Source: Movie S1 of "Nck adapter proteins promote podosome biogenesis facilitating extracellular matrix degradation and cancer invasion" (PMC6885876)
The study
The authors change the levels of the adaptor proteins Nck1 and Nck2 in cultured cells, mainly human umbilical vein endothelial cells (HUVEC), and study podosomes: actin-rich adhesive structures, seen as puncta of about 0.5 µm or grouped into rosettes. Constitutively active Src (cSrc-Y530F) is used to induce podosomes.

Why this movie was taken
It follows podosome dynamics in live cells. Two panels, by their printed labels: left, cSrcY530F; right, cSrcY530F plus mNck2 (mouse Nck2). Red is LifeAct-mCherry, which marks F-actin and is used as a podosome marker. The cells are probably HUVEC on fibronectin, imaged by TIRF with a 100x objective, so mainly the cell underside is seen. One frame every 15 s; the printed clock runs from 00:00:15 to 01:04:45 (h:min:s). No scale bar is seen. The caption is missing; cell type and movie number are inferred, and it is unsure whether endogenous Nck was also depleted in the right-hand cell.

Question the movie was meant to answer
How do actin structures at the cell underside behave over time, and do they differ between the two conditions?

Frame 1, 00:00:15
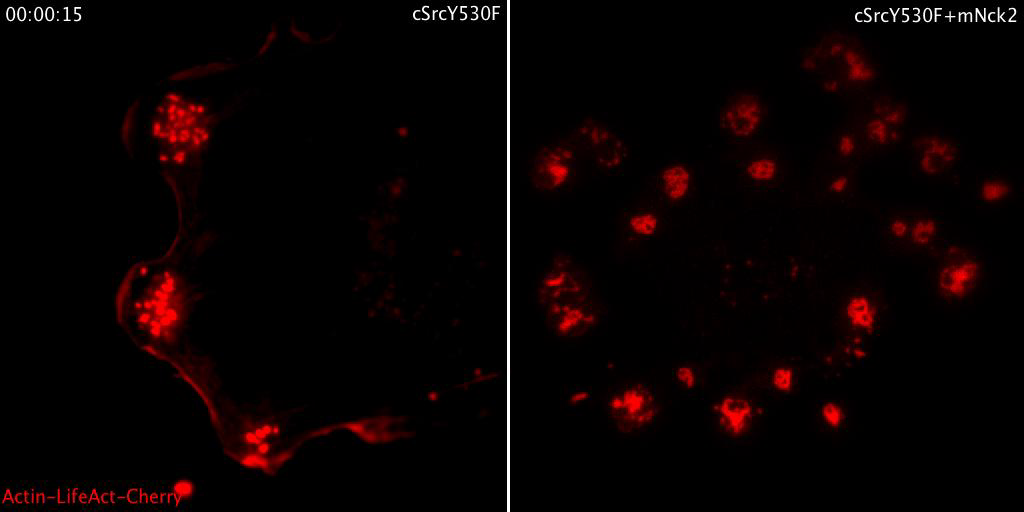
Podosomes are adhesive organelles that endothelial cells assemble on their underside: a core of branched F-actin, built by Arp2/3, is surrounded by integrins and their linker proteins. In other work, they turn over within minutes and can deliver proteases to the matrix. Src Y530F lacks the inhibitory tyrosine that normally keeps the kinase closed, so it continually phosphorylates podosome scaffolds such as Tks5 and cortactin. Nck could connect those signals to actin, because its SH2 domain binds phosphotyrosine while its SH3 domains recruit N-WASP and WIP. The movie probes whether extra Nck2 alters how podosomes organise and turn over.

Both cells have already built podosomes, so this is an ongoing state rather than induction. With Src alone, LifeAct marks separate cores packed into three clusters at bulging corners of the cell; actin bundles line the concave edges between them, probably under contractile tension. With mNck2, the cell carries about twenty compact assemblies spread around its periphery, many with hollow centres, as in the close-up, which suggests small rosettes. Actin is sparse beneath both cell centres, with only faint puncta. One cell per condition cannot separate an Nck2 effect from cell-to-cell variation, and a still frame says nothing yet about turnover.

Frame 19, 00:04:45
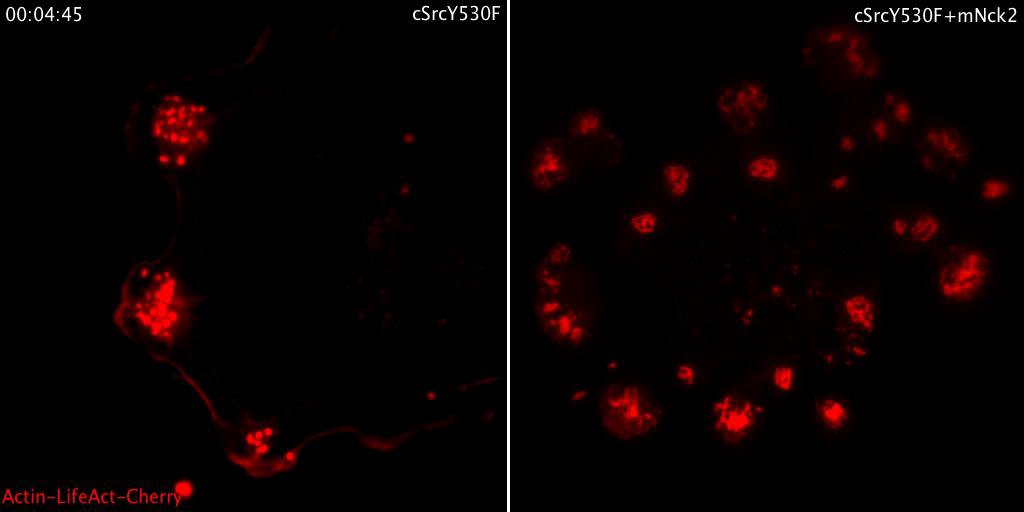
Over four and a half minutes, the podosome groups persist in both cells while actin is reorganised within and around them. With Src alone, the three clusters hold their positions and most cores keep their neighbours. One new punctum appears at the edge beside the lowest cluster by about 3:15 and persists, probably a nascent podosome. The cell margin changes faster: a patch of edge actin flares in the first two minutes, then fades, as a transient ruffle would. The actin bands between corners also thin, perhaps from disassembly or from lifting out of the TIRF field.

With mNck2, the small inner assemblies barely change, whereas several outer ones remodel. One assembly's cores gather into an arc along its outer side, others broaden, and a loose group fades as a compact one strengthens at its edge. This suggests local assembly on one side and loss on the other. Steady cores do not mean static actin: in other work, core filaments turn over within seconds to minutes, which LifeAct brightness alone cannot show.

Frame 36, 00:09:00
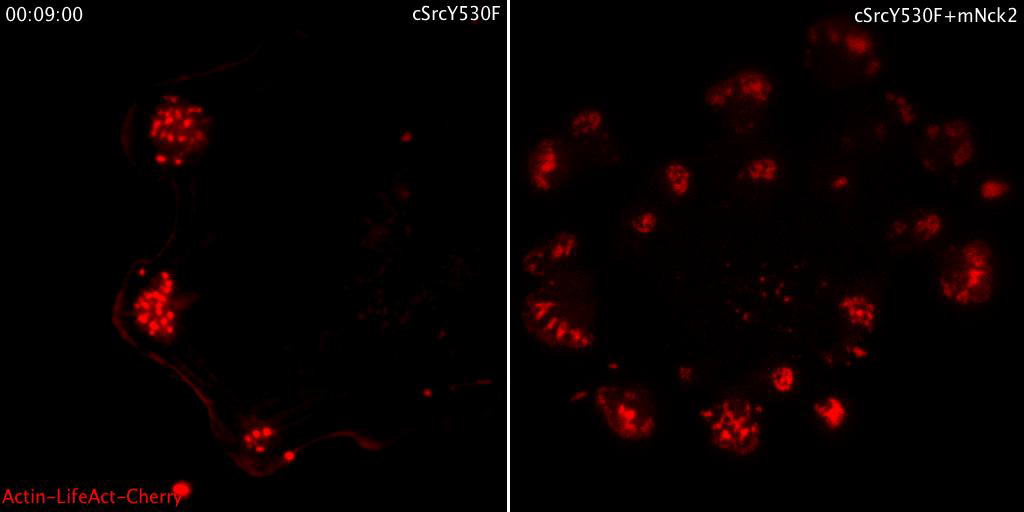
In the mNck2 cell, the outer assemblies now shift outward, with actin gained on the side facing the cell margin and lost behind. The large arc on the cell's left flank advances outward over about four minutes as its rounded cores become a row of short radial streaks, with only diffuse LifeAct signal on its inner side. The topmost central rosette likewise changes from a ring to an outer crescent. In other work, podosome rosettes expand by forming new cores at the rim while older ones disassemble, which would fit here, although sliding of existing cores is possible. A dense lower assembly loosens into separate cores and strands.

Inner assemblies are not all stable: one small one near the lower edge fades gradually and is almost gone by 9:00, probably dissolving, while its neighbour persists.

With Src alone, the three clusters stay anchored and keep most of their cores. The edge actin beside the lowest cluster thins, but its marginal punctum persists, so turnover there remains slow.

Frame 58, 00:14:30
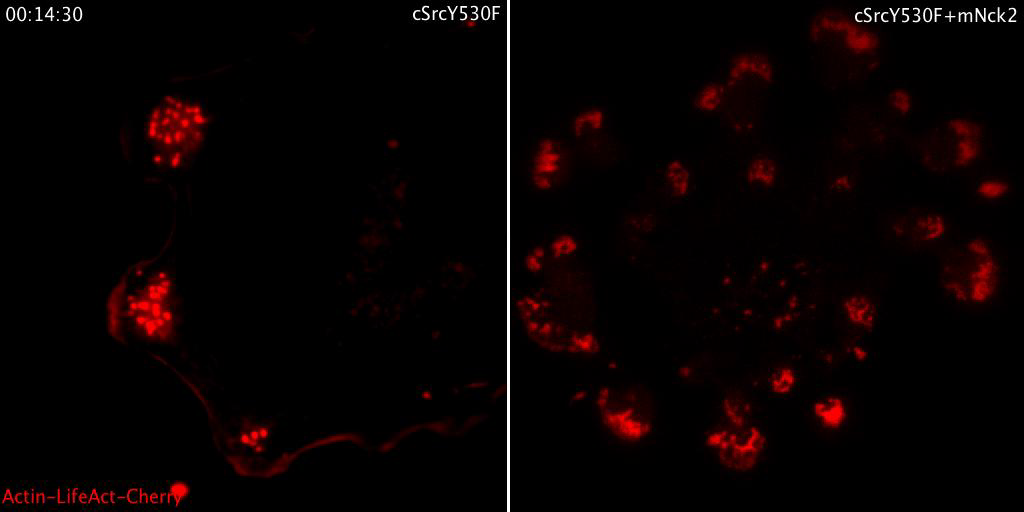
In the mNck2 cell, a podosome assembly now splits in two while others keep turning into outward-facing crescents. The topmost central crescent pinches at one end, and by about 11:30 a compact daughter sits beside it and stays separate to 14:30. In Src-transformed fibroblasts, rosettes multiply by such fission more often than by fresh assembly (PMC5765046). The upper end of the left arc likewise detaches as two small groups, while its radial streaks split into smaller puncta, perhaps as elongated cores fragment. The dense lower assembly, loosened at about 10:00, regains actin as a curved band on its outer side, and its lower-left neighbour and the right-hand assemblies gain a similar outer bias, which again fits rim assembly with loss behind. An inner rosette above the left arc fades by about 11:30, while puncta under the cell centre become more numerous.

With Src alone, the clusters stay anchored, but the marginal punctum fades and vanishes between 13:30 and 14:30, a lifetime of about eleven minutes. Edge actin thickens outside the middle cluster and extends along the lower margin, probably renewed ruffling, so the margin remains more dynamic than the clusters.

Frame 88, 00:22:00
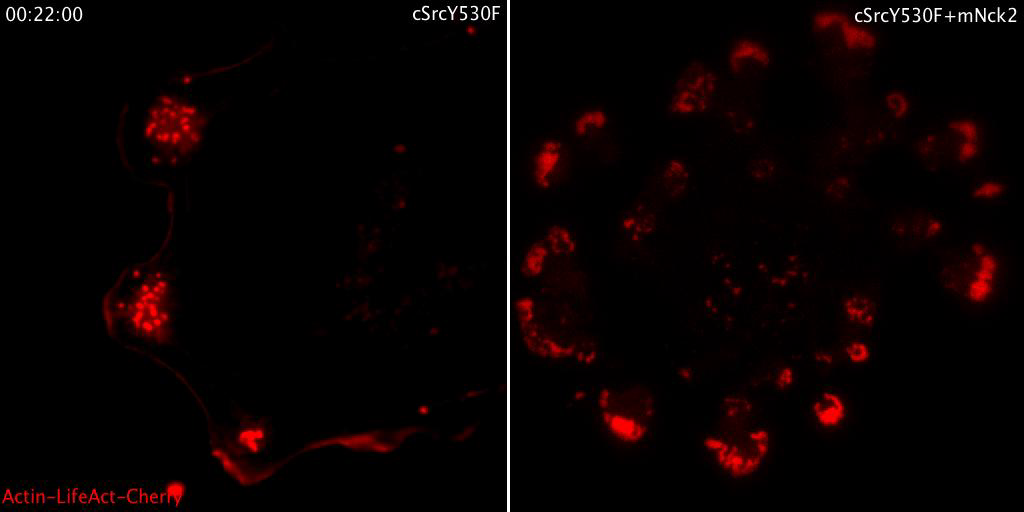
In the mNck2 cell, podosome assemblies grow, dissolve and re-form locally over these minutes, so rosette turnover is not simply outward drift. The compact daughter that split from the topmost central assembly loosens from about 18:00 and expands outward into a wider field of separate cores, while its parent moves outward as a clean crescent. A split-off group can therefore grow into an assembly of its own. Two small spots on the right side open into rings, the upper by about 17:00 and the lower by 20:00, probably as new cores form at the rim and central ones disassemble. An inner rosette near the top fades steadily, whereas the one I described as fading regains cores from about 17:00. Its site probably kept some adhesion or scaffold that could renucleate actin.

With Src alone, the clusters remain anchored. The middle one briefly extends a row of cores toward the margin around 18:15, and one outer core persists. A new punctum appears outside the upper cluster by about 20:00, probably a nascent podosome. The lowest cluster's few cores draw together, while edge actin beside it and along the lower margin thickens, consistent with continued ruffling.

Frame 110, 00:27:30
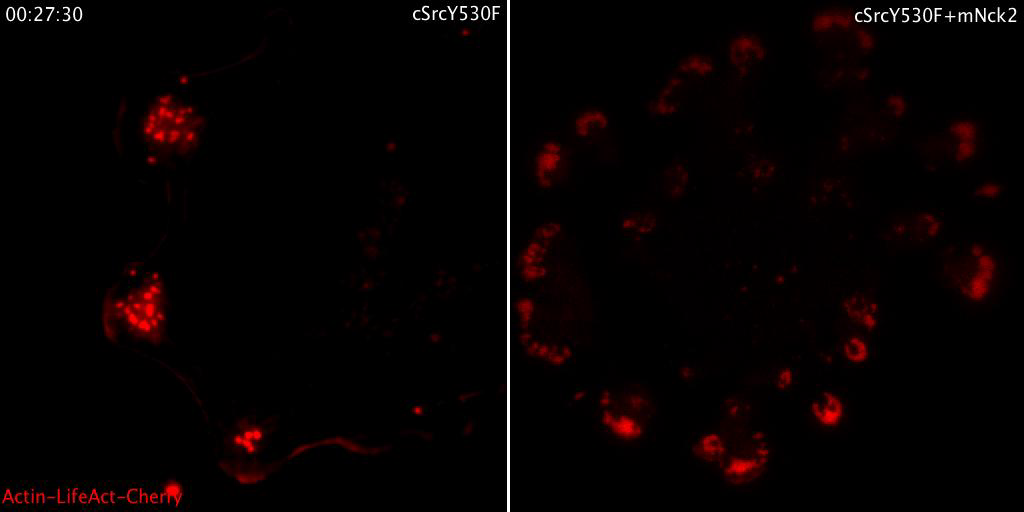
In the mNck2 cell, podosome assemblies continue to hollow out and expand outward. The loosened field of cores near the upper margin loses its middle from about 23:45 and is an open, outward-facing arc by 25:45. It has thus gone from compact group to scattered field to arc in under ten minutes, which fits cores forming at the rim while older ones behind disassemble. One end of the lowest crescent curls into a small separate ring by about 25:45, so a rosette may be able to bud from an existing one. Along the left flank, the arc resolves into a row of discrete cores. Rings are not permanent: of the two on the right side, the upper opens on its inner side and by about 24:30 is a small outward-facing crescent, while the lower stays a ring. Puncta under the cell centre fall from roughly fifteen to about six, a decline under way before the brief whole-cell dimming at 27:30.

With Src alone, the clusters remain anchored and keep most of their cores, although one of two outlying cores below the upper cluster is lost by about 23:00. The thick actin along the lower margin thins, probably as ruffling subsides.

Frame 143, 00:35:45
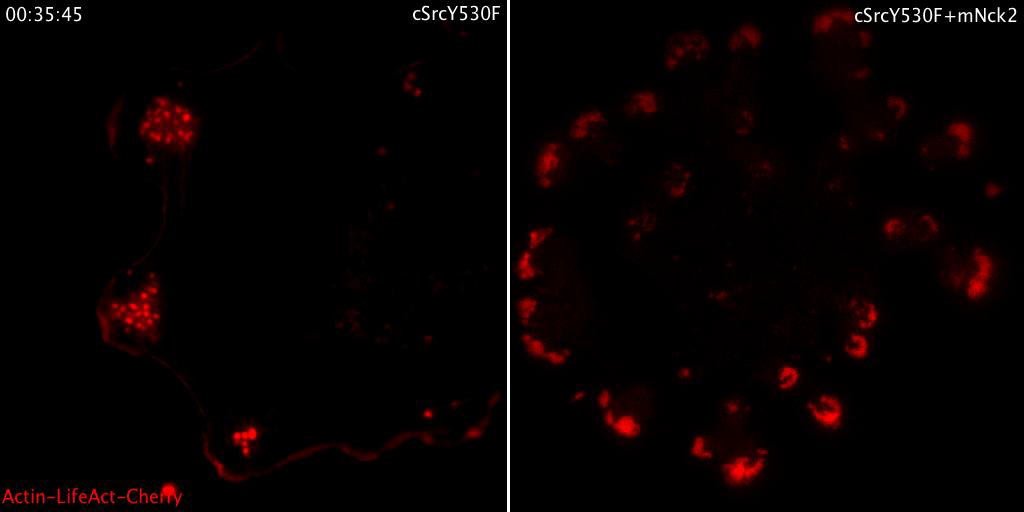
In the mNck2 cell, podosome assemblies both split and mature into rings. The upper-margin arc breaks in two: its trailing end separates by about 30:15 and condenses into a compact group, while the rest becomes a cluster of cores, as if connecting podosomes were lost. An inner assembly at the lower right, which had closed up, reopens into a small ring between about 31:00 and 33:00, so hollowing can recur at one site. The scattered cores on the right side organise into an outward-facing crescent, and the ring beside them thins on its inner side. These changes again fit rim assembly with loss behind. The ring that seemed to bud from the lowest crescent collapses into a compact streak by about 33:00, so that ring was short-lived.

With Src alone, the three clusters stay anchored, but the cell can still start new sites: one core appears well away from them between 33:30 and 34:00 and becomes several by 35:45. The punctum above the upper cluster fades from about 31:45. Edge actin becomes more continuous between the clusters and along the lower margin, probably from contractile bundling, ruffling or both.

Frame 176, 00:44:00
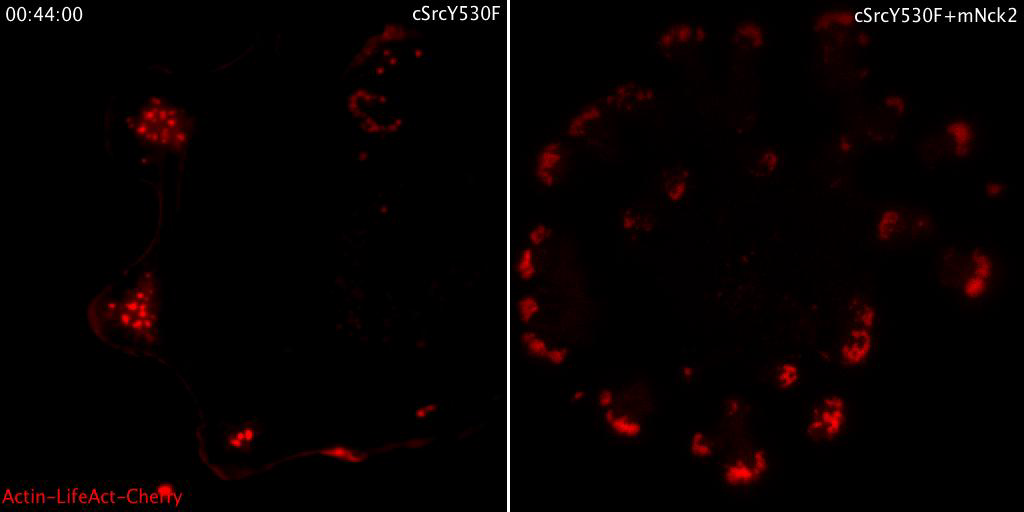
With Src alone, the new site I described at 35:45 grows into an expanding rosette. Its few cores form an open arc by 37:15, which keeps widening with a dark interior until about 41:00, more than doubling in height between 36:30 and 40:00. The podosome arc then breaks up, leaving a hooked lower arc and scattered cores by 44:00. Above them lies a smooth band without separate cores, probably edge actin or a bundle near the upper margin rather than podosomes. This probably reflects core assembly at the rim and loss behind. Hollowing, expansion and splitting therefore do not require extra Nck2 and can occur beside anchored clusters in the same cell; site age or local adhesion may matter. Those clusters hold position but are thinning, the upper and middle ones having lost roughly a third of their resolvable cores since the start. Actin along the lower margin concentrates into a bright streak, perhaps a contracting bundle or ruffle.

In the mNck2 cell, the compact group beside the upper-left assemblies spreads into a chain of cores that joins its neighbour, so assemblies can merge as well as split. The lower-right rosette loosens into discrete cores, and one ring of the right-hand pair fades to a spot as its partner strengthens. The left arc changes little.

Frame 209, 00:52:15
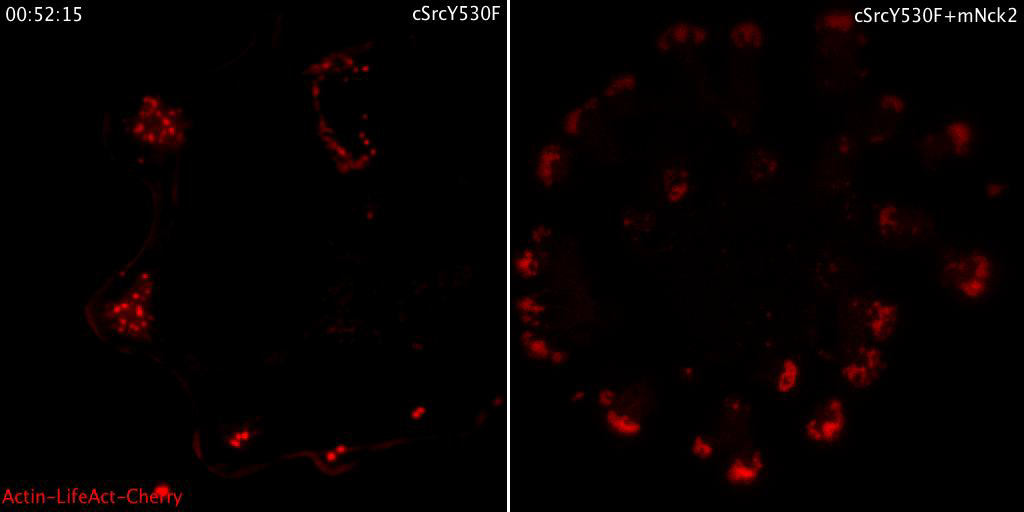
With Src alone, the newer site launches a second wave of podosome expansion, no faster than the first. The smooth upper band fades by about 46:45, while the hooked arc curls into a closed loop with a trailing tail of cores. The loop reopens by about 49:00 and merges with the tail into one large open rosette, which by 52:15 is about 1.7 times as tall as at 46:45. The advancing side stays a nearly continuous band, whereas the opposite side breaks into isolated cores around an empty interior. Core assembly at the leading rim with loss behind probably drives this, perhaps because the vacated interior is temporarily unable to renucleate cores. The three clusters remain anchored, but the upper one loses cores from its middle, so even a stationary cluster can begin to hollow. The streak along the lower margin, which I called a bundle or ruffle, resolves into two cores as edge actin bulges around them, so it probably included a nascent podosome site.

In the mNck2 cell, remodelling stays smaller and local. The upper-left chain gathers into outer crescents, the loosened lower-right rosette condenses into one, and the neighbouring ring above splits into two groups displaced outward. A small ring beside them closes to a spot by 49:30, then reopens, while inner rosettes near the upper centre weaken.

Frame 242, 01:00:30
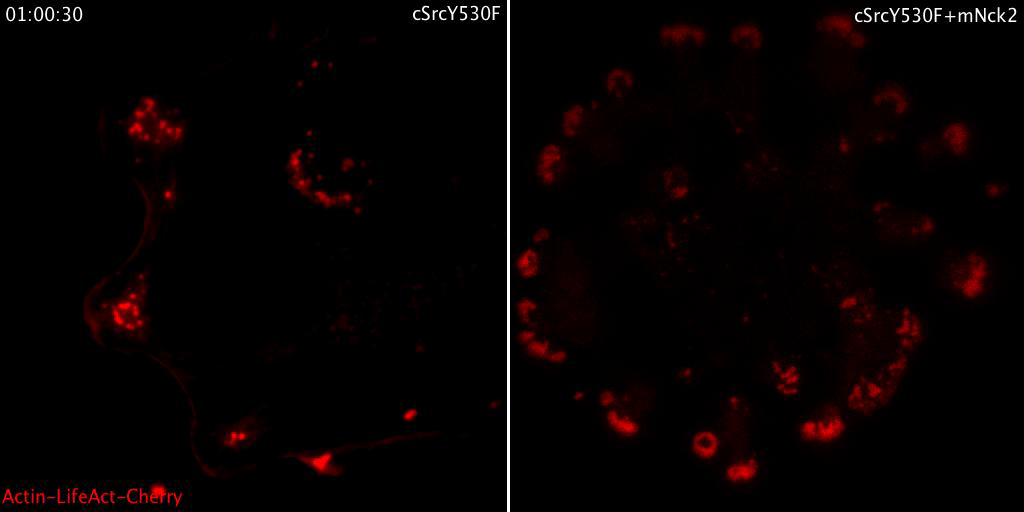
In the mNck2 cell, podosome assemblies that were expanding separately now meet and form a shared front. The split groups on the lower right spread outward from about 55:00 and by 57:45 make up a long, nearly continuous band facing the margin, with only diffuse LifeAct signal and a few cores behind. Nearby, a compact group near the lower margin opens into a clean ring by about 56:15 that widens steadily, the clearest case here of a core losing its middle as its rim grows. The inner oval rosette instead breaks into separate cores without expanding much, and the right-hand ring fades to scattered spots, so hollowing does not commit a rosette to growth. New scattered cores also appear beside the upper-left inner rosettes from about 56:30, so the cell interior can still assemble podosomes.

With Src alone, the big rosette's upper half dissolves into a few cores while its lower arc keeps advancing, then fragments. Cores persist or reappear inside it, weakening my suggestion that vacated ground cannot renucleate. The anchored clusters stay in place but thin further, the upper one now an irregular ring around an emptied middle. A new punctum forms at the concave edge around 56:00 and persists.

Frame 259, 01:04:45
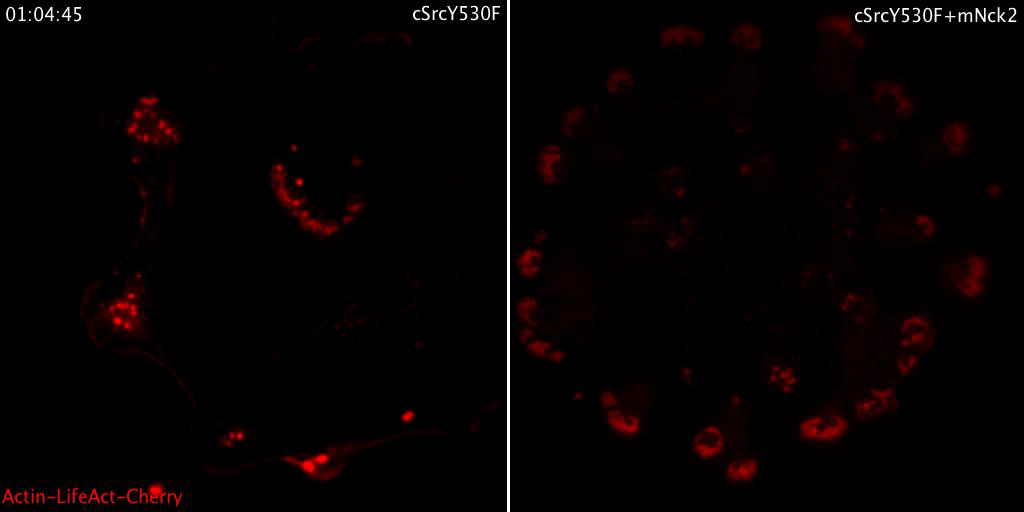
In the mNck2 cell, the shared podosome front near the lower-right margin separates again into units: its upper end closes into a ring by about 1:03:15, a small group remains beside it, and the lower end keeps a patch of cores. Merging therefore did not commit these assemblies to one stable front. The compact group below hollows into a flattened ring by 1:04:45, while the clean ring nearby widens only slightly. The whole cell repeatedly dims and recovers between frames, including at the end, so I do not read that as podosome loss.

With Src alone, the large rosette recovers: its fragmented lower arc becomes a nearly continuous crescent that expands away from the upper margin and further beneath the cell body, probably as cores renucleate at the rim, while the scattered cores above fade. The clusters remain anchored, now with about half their initial cores, but the concave-edge punctum fades by about 1:04, so it was transient, as edge actin there rearranges into strands.

Both cells hollow, expand and split rosettes; the visible difference is mNck2's many small peripheral assemblies, still from one cell each.

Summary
Active Src probably drives scaffold phosphorylation that recruits actin-nucleating proteins, building podosome cores on the cell underside. Groups of cores reorganise as some form and others disassemble.

Both cells already have podosomes at 0:15. With Src alone, three corner clusters stay anchored throughout but lose about half their resolvable cores, and the upper one empties in the middle from about 52:15; edge actin thickens and thins between them. A marginal punctum lasts about eleven minutes. From about 33:45 a new site appears, becomes an open arc by 37:15, breaks up, then expands into a large rosette by 52:15. It fragments and recovers by 1:04:45 as a crescent advancing beneath the cell body.

With mNck2, about twenty assemblies surround the cell. From about 5:00 many outer ones become outward-facing crescents, consistent with core assembly at the rim and loss behind. One splits off a daughter by about 11:30 that later grows. Between 14:30 and 1:00:30 they hollow, split, merge and re-form. By 1:04:45 most lie along an oval perimeter, while several inner rosettes have weakened.

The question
The movie answers partly. Underside actin is dynamic in both cells: podosome groups persist for tens of minutes while their cores rearrange, and rosettes hollow, expand and split with or without extra Nck2 (Src alone, 37:15–1:04:45; mNck2, 9:00–1:04:45). Organisation differs visibly at 0:15, 27:30 and 1:04:45: a few anchored clusters of separate cores plus one late, large rosette, against many small peripheral rosettes and crescents. It cannot attribute this to Nck2, because there is one cell per condition, endogenous Nck status is unsure, and the Src cell is only partly in view. Core turnover rates and matrix degradation were not measured. Brightness comparisons are limited because the Src panel fades and the mNck2 panel repeatedly dims as a whole.

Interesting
1. With Src alone, anchored clusters and an expanding rosette coexist (52:15), and the anchored upper cluster hollows without expanding. Local adhesion, tension or site age may set the behaviour, beyond Src activity alone. Coexistence is certain; the cause is a guess. Imaging integrin or vinculin with LifeAct, and varying fibronectin or inhibiting myosin locally, would test it.

2. In the mNck2 cell, outward advance slows: the topmost central assembly moves far by 27:30, then hardly between 52:15 and 1:04:45, and the left arc stops by about 22:00. The cell margin may stop them. I am confident of the slowing, not the cause, since the margin is unlabelled. A membrane marker and confining micropatterns would test this.

3. Advancing mNck2 assemblies leave diffuse LifeAct signal behind (left arc, 14:30–52:15), whereas the large Src-alone rosette's interior is dark at 52:15. Residual actin or closer membrane could explain it, or a different display scale in each panel. My confidence is low. Combining a TIRF membrane marker with fluorescent fibronectin, displayed on one scale, would separate actin, membrane height and matrix loss.

